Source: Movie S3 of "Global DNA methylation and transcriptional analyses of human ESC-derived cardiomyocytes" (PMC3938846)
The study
The authors differentiate H9 human embryonic stem cells (hESCs) into cardiomyocytes (hCMs) in culture, using the GSK3 inhibitor CHIR99021 and then the Wnt inhibitor IWP4, and compare gene expression and promoter DNA methylation in hCMs, undifferentiated hESCs and hESC-derived neural stem cells.

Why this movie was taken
It is part of the basic description of the cultures. On day 15 of differentiation, cell sheets or clusters were collected by washing or manual picking, replated on fresh Matrigel-coated dishes and kept in RPMI/B27 medium. This movie shows such subcultured cells on day 25, filmed on an Olympus IX51 inverted microscope with a 20x objective. It is a single greyscale transmitted-light view (it looks like phase contrast, but this is not stated). No fluorescent marker is described and no treatment is mentioned during filming. Frame interval, real duration and scale are not given; there is no clock or scale bar in the frames seen. Some of the file's 370 frames are repeats (about 256 are distinct).

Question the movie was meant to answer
What do the replated cells look like at day 25, and what, if anything, do they do while being filmed?

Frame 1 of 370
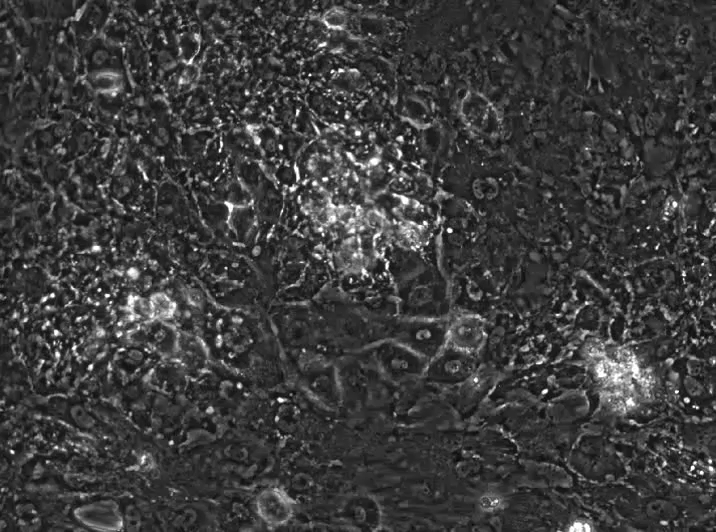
This is a human heart-muscle culture ten days after replating. Wnt activation by CHIR99021 pushed the stem cells toward mesoderm, and Wnt inhibition by IWP4 then favoured cardiac fate. From other work, such cardiomyocytes are immature and often fire on their own: pacemaker currents and calcium released from internal stores depolarize the membrane, calcium entry triggers further release, and sarcomeres shorten. Gap junctions pass the impulse on, so connected cells can beat together and drag passive neighbours with them. The movie asks whether these cells kept that ability after being detached and reseeded.

The cells have reattached and spread into a nearly continuous but uneven layer. Below the central cluster, broad, flat cells meet along distinct borders, and several show round nuclei with prominent nucleoli, as expected of spread, living cells. Elsewhere cells crowd together, and the brightest, granular mounds are probably thick remnants of the transferred sheets or clusters, possibly with dead cells and debris on top. The variety of shapes suggests a mixed population, perhaps including fibroblast-like cells, but without a marker or resolved striations I cannot say which cells are cardiomyocytes. One still frame cannot show contraction either; repeated, coordinated shortening and recoil would be the evidence.

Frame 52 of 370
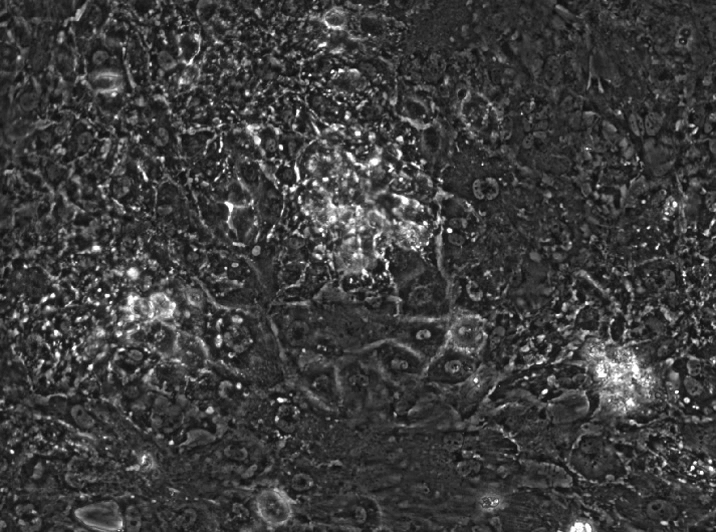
The culture is at mechanical rest throughout this stretch. Cell borders, nuclei and the granular mounds keep their positions, and neither the flat cells below the central cluster nor the crowded cells around the lower-left mound shorten and recoil. The finer cell detail now visible comes from the video encoding settling, not from cells changing shape.

If these cells are beating cardiomyocytes, this is probably the pause between beats. From other work, in that phase SERCA and the sodium-calcium exchanger keep cytosolic calcium low, sarcomeres stay relaxed, and pacemaker currents slowly bring the membrane back to threshold, none of which transmitted light can show. The stillness fits equally well with cells that do not contract. Because the frame interval is unknown, this stretch neither sets a beating rate nor rules beating out.

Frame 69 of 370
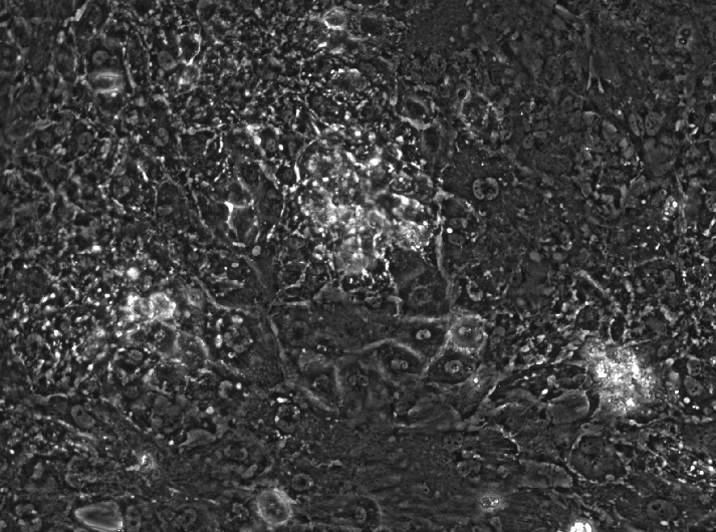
The culture stays mechanically quiet. In the cells between the central and lower-left mounds, the junctional borders, the small round body beside them and the granular mass itself all keep their places. Any change is no larger than the flicker between neighbouring frames, so there is no shortening and recoil, and no local twitch passing into adjoining cells.

This extends the rest already seen without explaining it. If cardiomyocytes here are still pacing themselves, they are probably between beats, with calcium too low to engage the sarcomeres. Non-contractile cells would look the same. The cells also show no migration, rounding up or detachment, so the replated layer appears stably attached over this short, untimed stretch.

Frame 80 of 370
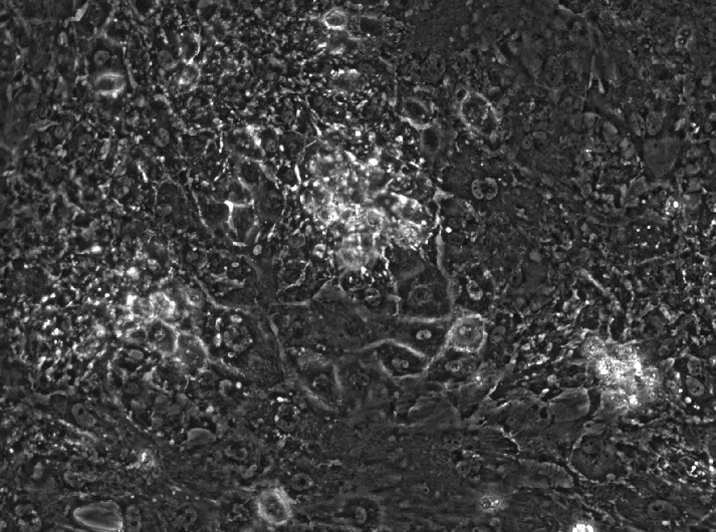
The culture contracts: just after frame 69 the resting layer is pulled out of shape within about three frames, and more than half of it moves in uneven directions. The right-hand mound moves furthest, by about an eighth of a large nucleus's width, away from the smooth cells on its inner side, which partly follow. The paired rounded cells of the lower-left mound are first pulled away from the central mound and by the end have largely come back. The lower part of the central mound is drawn toward its upper part, so the mound shortens by roughly 3%, while a ring-shaped cell beyond the bright junction and a nucleus on the far side of the mound are both drawn toward it. The bright junction and the small round body move together toward the mounds' side of the layer, away from the flat cells.

Rims become bolder in the lower-left mound and hardly change in the flat cells, as if mound cells thicken while they shorten. Opposing directions rule out stage drift. Calcium release engaging sarcomeres, with force passing through junctions to attached neighbours, is the likely cause; no calcium signal is recorded. The near-simultaneous start suggests electrical coupling but does not locate a pacemaker.

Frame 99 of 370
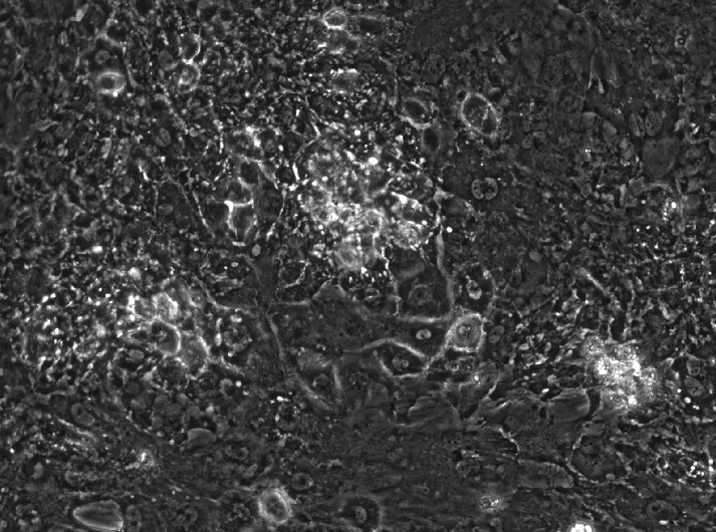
The layer stays contracted and its shape keeps changing slowly. After the fast start, the lower part of the central mound and the bright junction creep a little further and then hold. The paired rounded cells of the lower-left mound, first pulled away from the central mound, pass their resting position and end up displaced toward it. Rims in the lower-left mound, the ring-shaped cell and the oval cell beyond the central mound reach their boldest, fitting cells that have thickened. In the last few frames the right-hand mound starts to slip back, the first sign of relaxation.

The reversal in the lower-left mound suggests that neighbouring groups of cells pull against each other and that the balance shifts during one contraction. In other work, stem-cell-derived cardiomyocyte monolayers on rigid dishes show such multiphasic movement, and a model attributes it to stronger cells stretching weaker neighbours until their own force falls (PMC9299844). The round body travels with the junction, so those two sites are carried together rather than squeezed against each other.

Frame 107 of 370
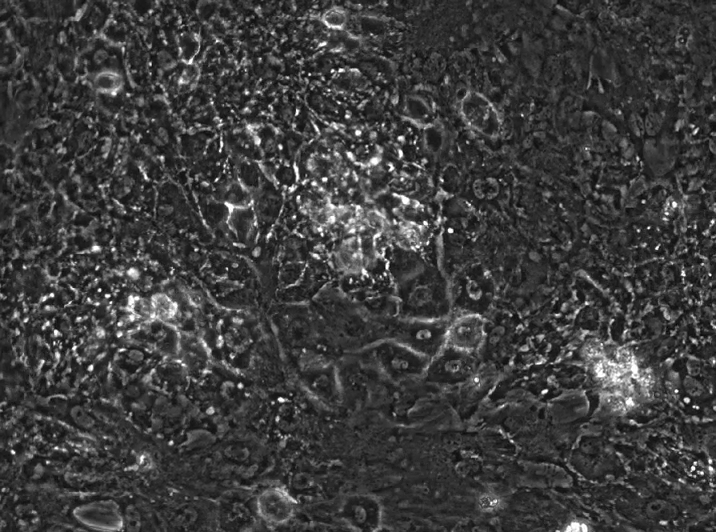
The culture relaxes, and attached cells spring back. The right-hand mound and the lower part of the central mound return almost to their resting places, while the ring-shaped cell beyond the junction and the nucleus on the far side of the central mound move apart as the mound lets them go. The bright junction and the small round body travel back together and swing slightly past rest, so the cell material between them is not shortened; it is carried as one piece. The lower-left mound lags and is still partly displaced at the end.

Rims fade in the lower-left mound and around the compact cell beside the flat cells, as expected if cells flatten again. Calcium removal by SERCA and sodium-calcium exchange, followed by detachment of cross-bridges, would produce this; the movie shows only the mechanical result. Shortening followed by return to the starting shape is one contraction cycle, which strongly supports beating cardiomyocytes somewhere in this layer. The overshoot is probably elastic recoil, or late pulling by the parts that have not yet relaxed.

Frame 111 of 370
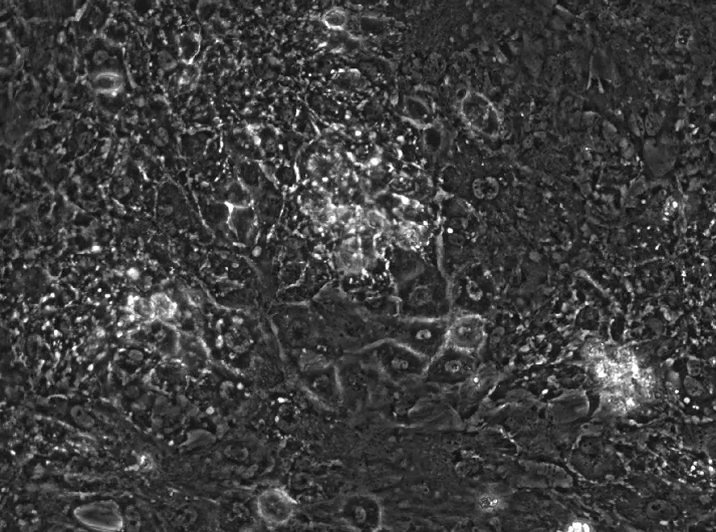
The layer is finishing its relaxation. The right-hand and central mounds are already back at rest, while slower parts are still settling: the bright junction and the small round body give up about half of their overshoot, the paired cells of the lower-left mound slide further back, and the long border and compact cell beside the flat cells return most of the way. Rims around the cell just above the junction soften as well.

The mounds therefore recover before the thinner tissue around them. Calcium may be cleared at different speeds in different cells, or passive cells and matrix may simply creep back more slowly than the muscle lets go. In other work on single stem-cell-derived cardiomyocytes, relaxation usually takes longer than contraction (PMC3984432), and the slow tail here agrees with that, although no duration in seconds can be given.

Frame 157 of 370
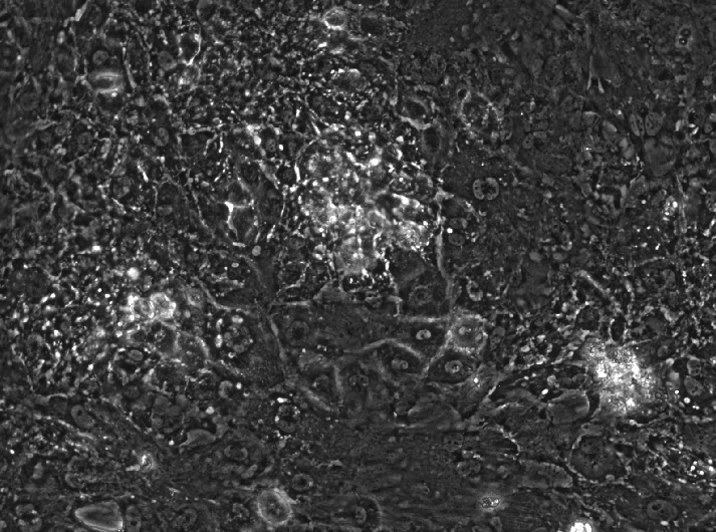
The layer completes its return and then rests. The last displaced cells, in the lower-left mound and beside the flat cells, are close to home by about frame 118, and from then on every landmark sits where it was before the contraction. Rims around the oval cell beyond the central mound weaken and nuclei below the lower-left mound become clearer as the tissue goes back to its resting height and focus.

The contraction thus lasted about 48 frames from first movement to near-complete return: a fast start, a contracted phase of roughly 25 frames, and a slower relaxation. Recovery of the same shape means that the force was reversible, unlike a one-off tear, cell detachment or migration. If the cells are pacing themselves, they are now probably in diastole, with calcium low and the membrane drifting back toward threshold, which transmitted light cannot show.

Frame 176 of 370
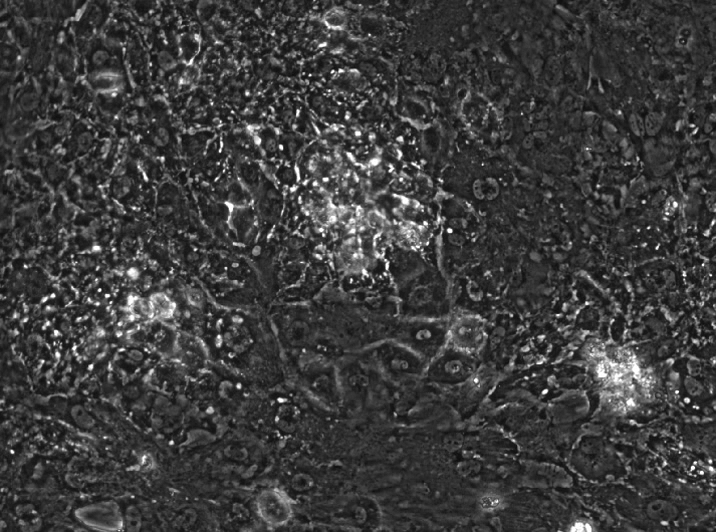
The layer is at mechanical rest. The right-hand mound, the smooth cells along its inner side, the nuclei farther up and the junction between the other two mounds all stay at their resting positions, with changes no larger than the flicker.

This is probably diastole. The rest has now lasted about 58 frames, somewhat longer than the contraction before it, so the cells spend more time relaxed than shortened. The resting shape is set by adhesion to Matrigel, cell-cell junctions and standing cytoskeletal tension. From other work, this is when SERCA refills calcium stores and pacemaker currents bring the membrane back to threshold. Single stem-cell-derived cardiomyocytes in one study stayed relaxed for about 0.4 to 4 seconds between beats (PMC3984432), but with no frame interval this pause cannot be placed on that scale. One cycle does not yet show a rhythm.

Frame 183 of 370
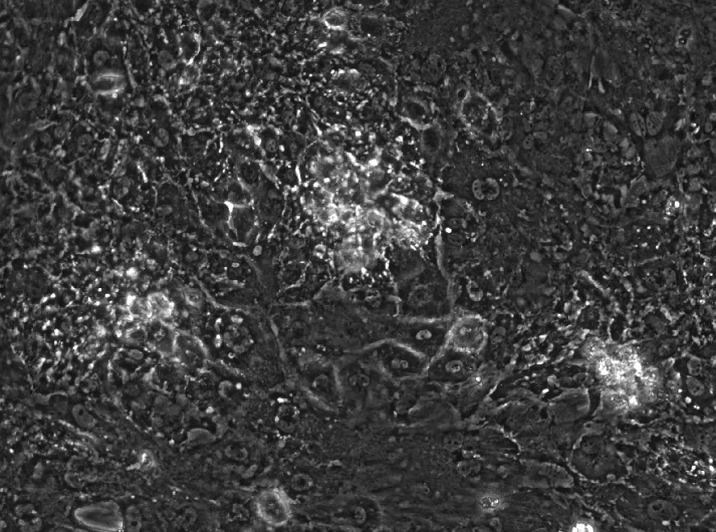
The culture begins a second contraction, about 109 frames after the start of the first. Again the change is sudden. The right-hand mound moves away from its smooth inner neighbours, which start to follow. The paired rounded cells of the lower-left mound are pulled away from the central mound, and the ring-shaped cell beyond the bright junction is drawn toward it. The lower part of the central mound starts toward its upper part a little later, and the bright junction and flat cells have hardly moved yet. Rims of the cells below the pair become bolder.

Repetition with the same directions is what spontaneous, rhythmic firing would give: a new depolarization, calcium-triggered calcium release and sarcomere shortening. The thick mounds move first and most, so they are the best candidates for contractile tissue, with thinner regions following through their attachments. Whether they also hold the pacemaker is unknown, because differences in start time are close to the spacing of distinct frames.

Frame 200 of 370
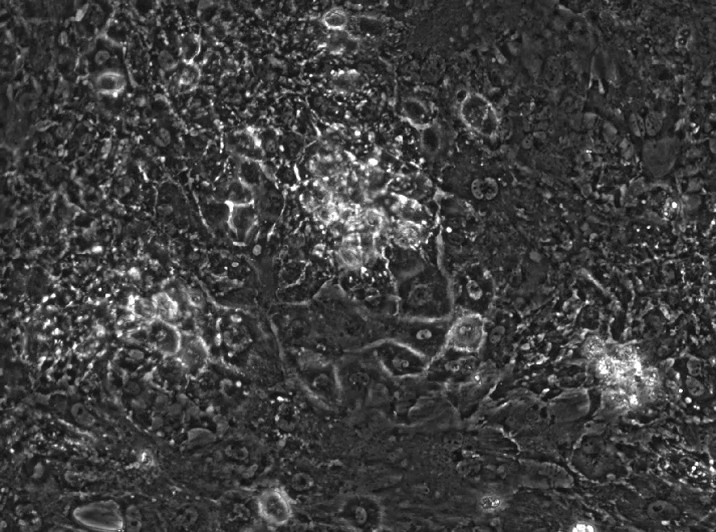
The second contraction deepens and spreads into the thinner layer. The lower part of the central mound is drawn further toward its upper part, and the strip between it and the border of the flat cells lengthens slightly, so flat cells there are probably being stretched. The bright junction and the small round body move together in the same direction as the mound. The paired cells of the lower-left mound reverse again, from displaced away from the central mound to displaced toward it, just as they did in the first contraction. The right-hand mound stays pulled out.

Rims grow bolder in the lower-left mound, the ring-shaped cell, the oval cell and the compact cell. Cells thickening as they shorten, and rising through the plane of focus, would explain this together with the sideways pull.

The clearer outlines show rounded, closely packed cells within the central mound too, so it is probably also a remnant of a transferred cluster. Whether each of those cells is a cardiomyocyte remains unshown.

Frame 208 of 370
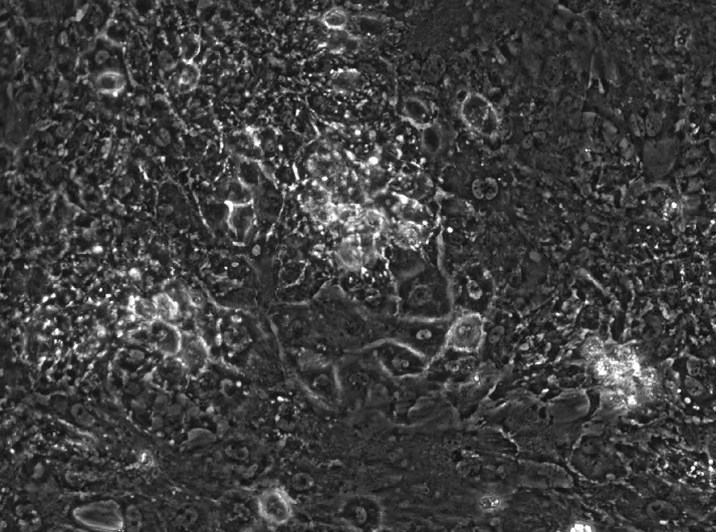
The contraction turns into relaxation, and the mounds do not let go together. The right-hand mound slips back first, about 26 frames after this contraction began, the same delay as in the first one, and the smooth cells on its inner side follow it home. The lower part of the central mound has begun to lengthen again. The lower-left mound is still being drawn toward the central mound, and the ring-shaped cell and bright junction remain displaced with their neighbours.

Earlier release on one side can let cells that are still contracted pull harder on the other, which would explain the late shift of the lower-left mound. Differences in action potential length, calcium clearance or stiffness could set this order; the movie cannot separate them. The repeated timing is better explained by a contraction programme running in coupled cells than by chance tension release.

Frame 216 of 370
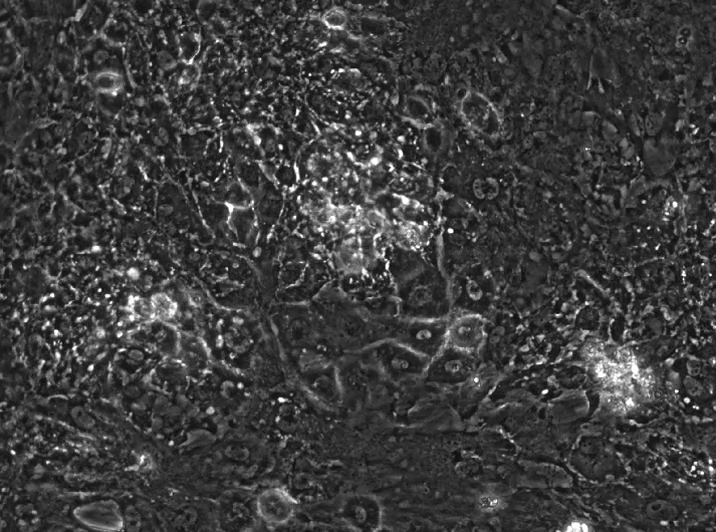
The layer relaxes for the second time. The right-hand mound and the lower part of the central mound come back nearly to rest, and the ring-shaped cell and the nucleus on the far side of the central mound move apart as they are released. The bright junction and the small round body swing back together, slightly past their resting places, as in the first relaxation. The lower-left mound, last to go, is about halfway home, and the rims of its cells and of the compact cell beside the flat cells fade.

Two contraction and relaxation cycles starting about 109 frames apart, with the same parts moving in the same order, make rhythmic beating the clear reading. Sarcomeres are probably releasing as calcium is pumped back into stores and out of the cells, while stretched junctions, flat cells and Matrigel attachments supply the recoil. The return is slower than the onset, as is usual for stem-cell-derived heart muscle (PMC3984432).

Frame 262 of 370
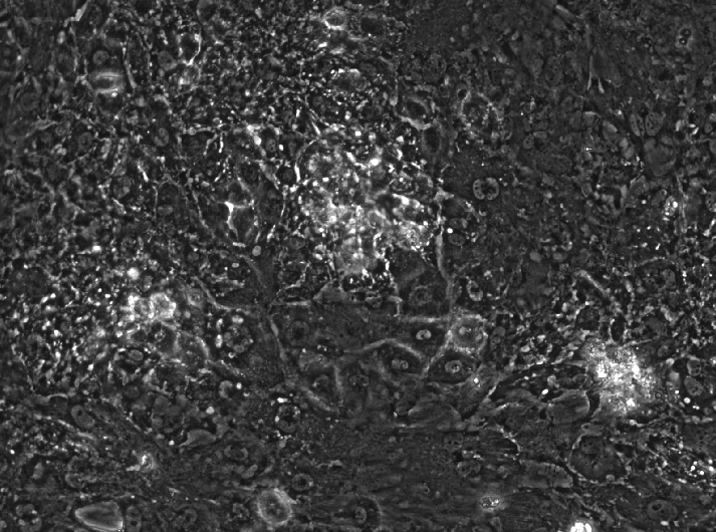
The layer finishes relaxing and returns to rest. Over roughly the first 12 frames the bright junction and the small round body lose their overshoot, and the lower-left mound and the cells bordering the flat area slide home; after that nothing moves. The rim of the oval cell beyond the central mound weakens, the compact cell beside the flat cells loses its bold outline, and nuclei below the lower-left mound become clearer, all as after the first contraction.

The second contraction lasted about as long as the first, close to 50 frames, and ended in the same resting shape. Such consistency suggests that similar groups of cells are recruited each time and that their attachments hold. The quiet phase is probably diastole, with calcium low and cross-bridges detached. No seconds can be assigned, because the frame interval is unknown.

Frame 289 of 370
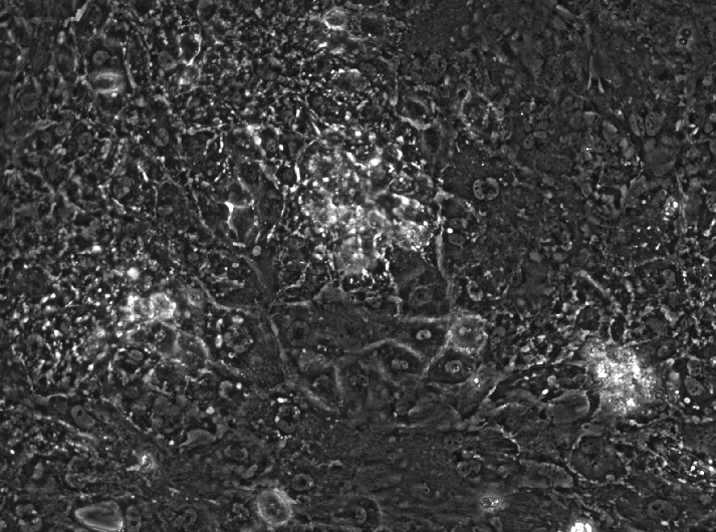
The layer stays at mechanical rest. The bright junction, the small round body below it, the paired cells of the lower-left mound and the flat cells' borders all keep their places, with changes no larger than the flicker, so no force is visibly passing between neighbours.

The rest has lasted about 60 frames since the second relaxation ended, as long as the rest between the first two contractions. This is probably diastole, with calcium low and pacemaker currents slowly bringing the membrane toward threshold. The first two contractions started about 109 frames apart, so a regular pacemaker would fire again about now; a delay of a few frames would still fit, since stem-cell-derived cardiomyocytes show variable intervals between beats (PMC6773847).

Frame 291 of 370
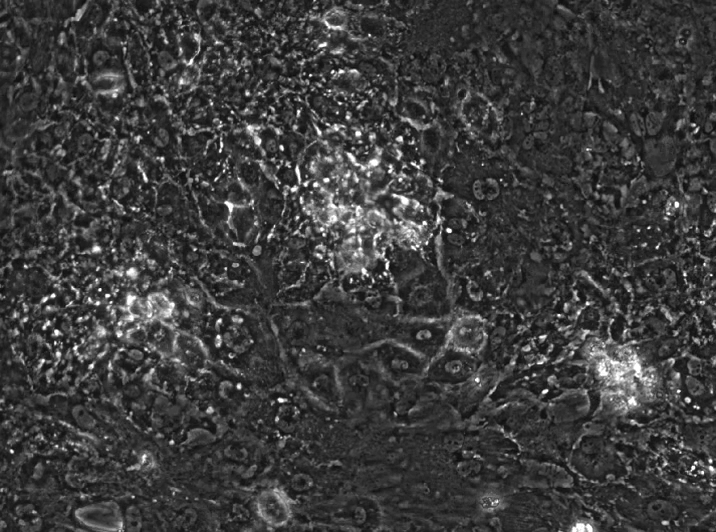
The culture starts a third contraction, about 112 frames after the second began. Within two frames the right-hand mound moves away from its inner neighbours, the paired cells of the lower-left mound are pulled away from the central mound, and the ring-shaped cell beyond the bright junction is drawn toward it. The rims of the cells below the pair become bolder. The bright junction, round body and flat cells have barely begun to move, as in the first frames of the earlier contractions.

Three starts at nearly even spacing show a rhythm, most simply explained by spontaneous pacemaking in coupled cardiomyocytes, since no stimulus is described. The fast start is what calcium-induced calcium release and sarcomere shortening would give. Mounds well apart in the layer begin together to within the few frames that can be resolved, so an electrical signal probably reaches them all; slow mechanical dragging from one mound would be less even.

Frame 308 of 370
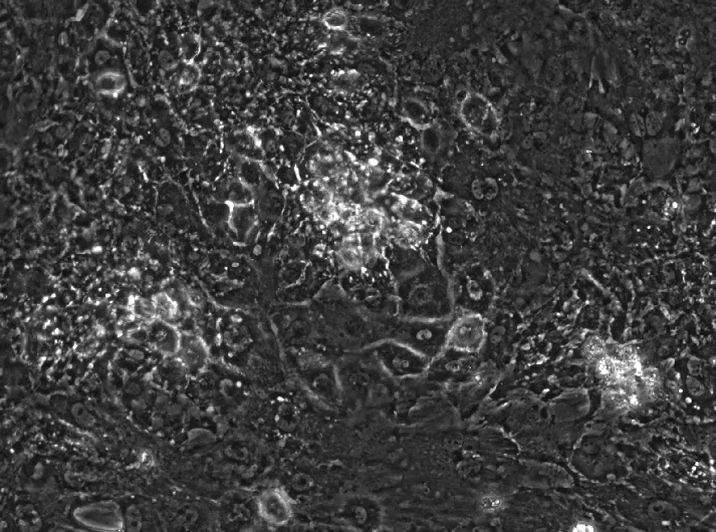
The third contraction builds to its full shape. The right-hand mound moves further out, the lower part of the central mound is drawn toward its upper part, and the bright junction and small round body are carried along with it. The paired cells of the lower-left mound reverse for the third time, from away from the central mound to toward it. Rims strengthen around the lower-left mound's cells, the ring-shaped cell, the oval cell and the compact cell, while the flat cells' own contrast hardly changes.

Most of the displacement is made early and the rest creeps in over many frames. Fast shortening followed by a slow redistribution of tension between stronger and weaker cells would give this course. Rim brightening accompanies real sideways pull, so a change in cell height during contraction explains it better than focus drift alone, although thickened cells moving through the focal plane would add to it.

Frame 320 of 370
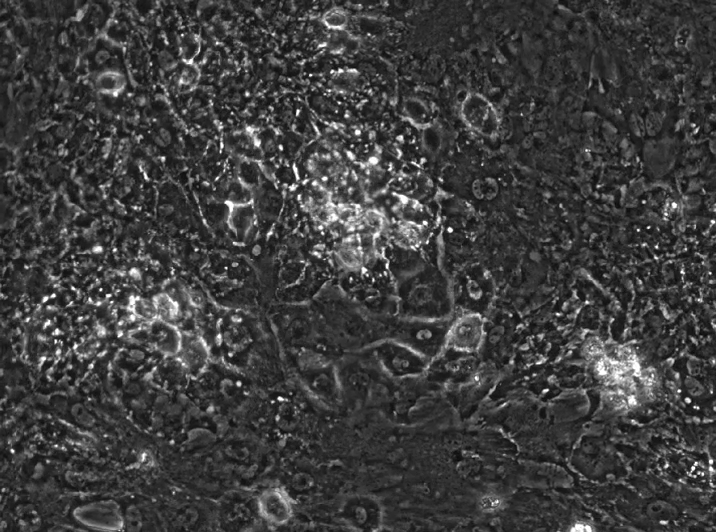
The third contraction peaks and starts to relax. The right-hand mound slips back first, about 26 frames after the start, the same delay as before, and the smooth cells beside it follow. The lower part of the central mound starts to lengthen again. The lower-left mound is still being pulled toward the central mound, the ring-shaped cell stays drawn in, and the bright junction and round body remain displaced with their neighbours. Rims stay bold in the lower-left mound.

Release therefore passes through the layer in the same order for the third time. The right-hand mound may contain cells that repolarize or clear calcium sooner, or it may recoil sooner because stiffer tissue pulls it back. The repeated order shows that local differences in contraction are stable features of this culture, not random movement.

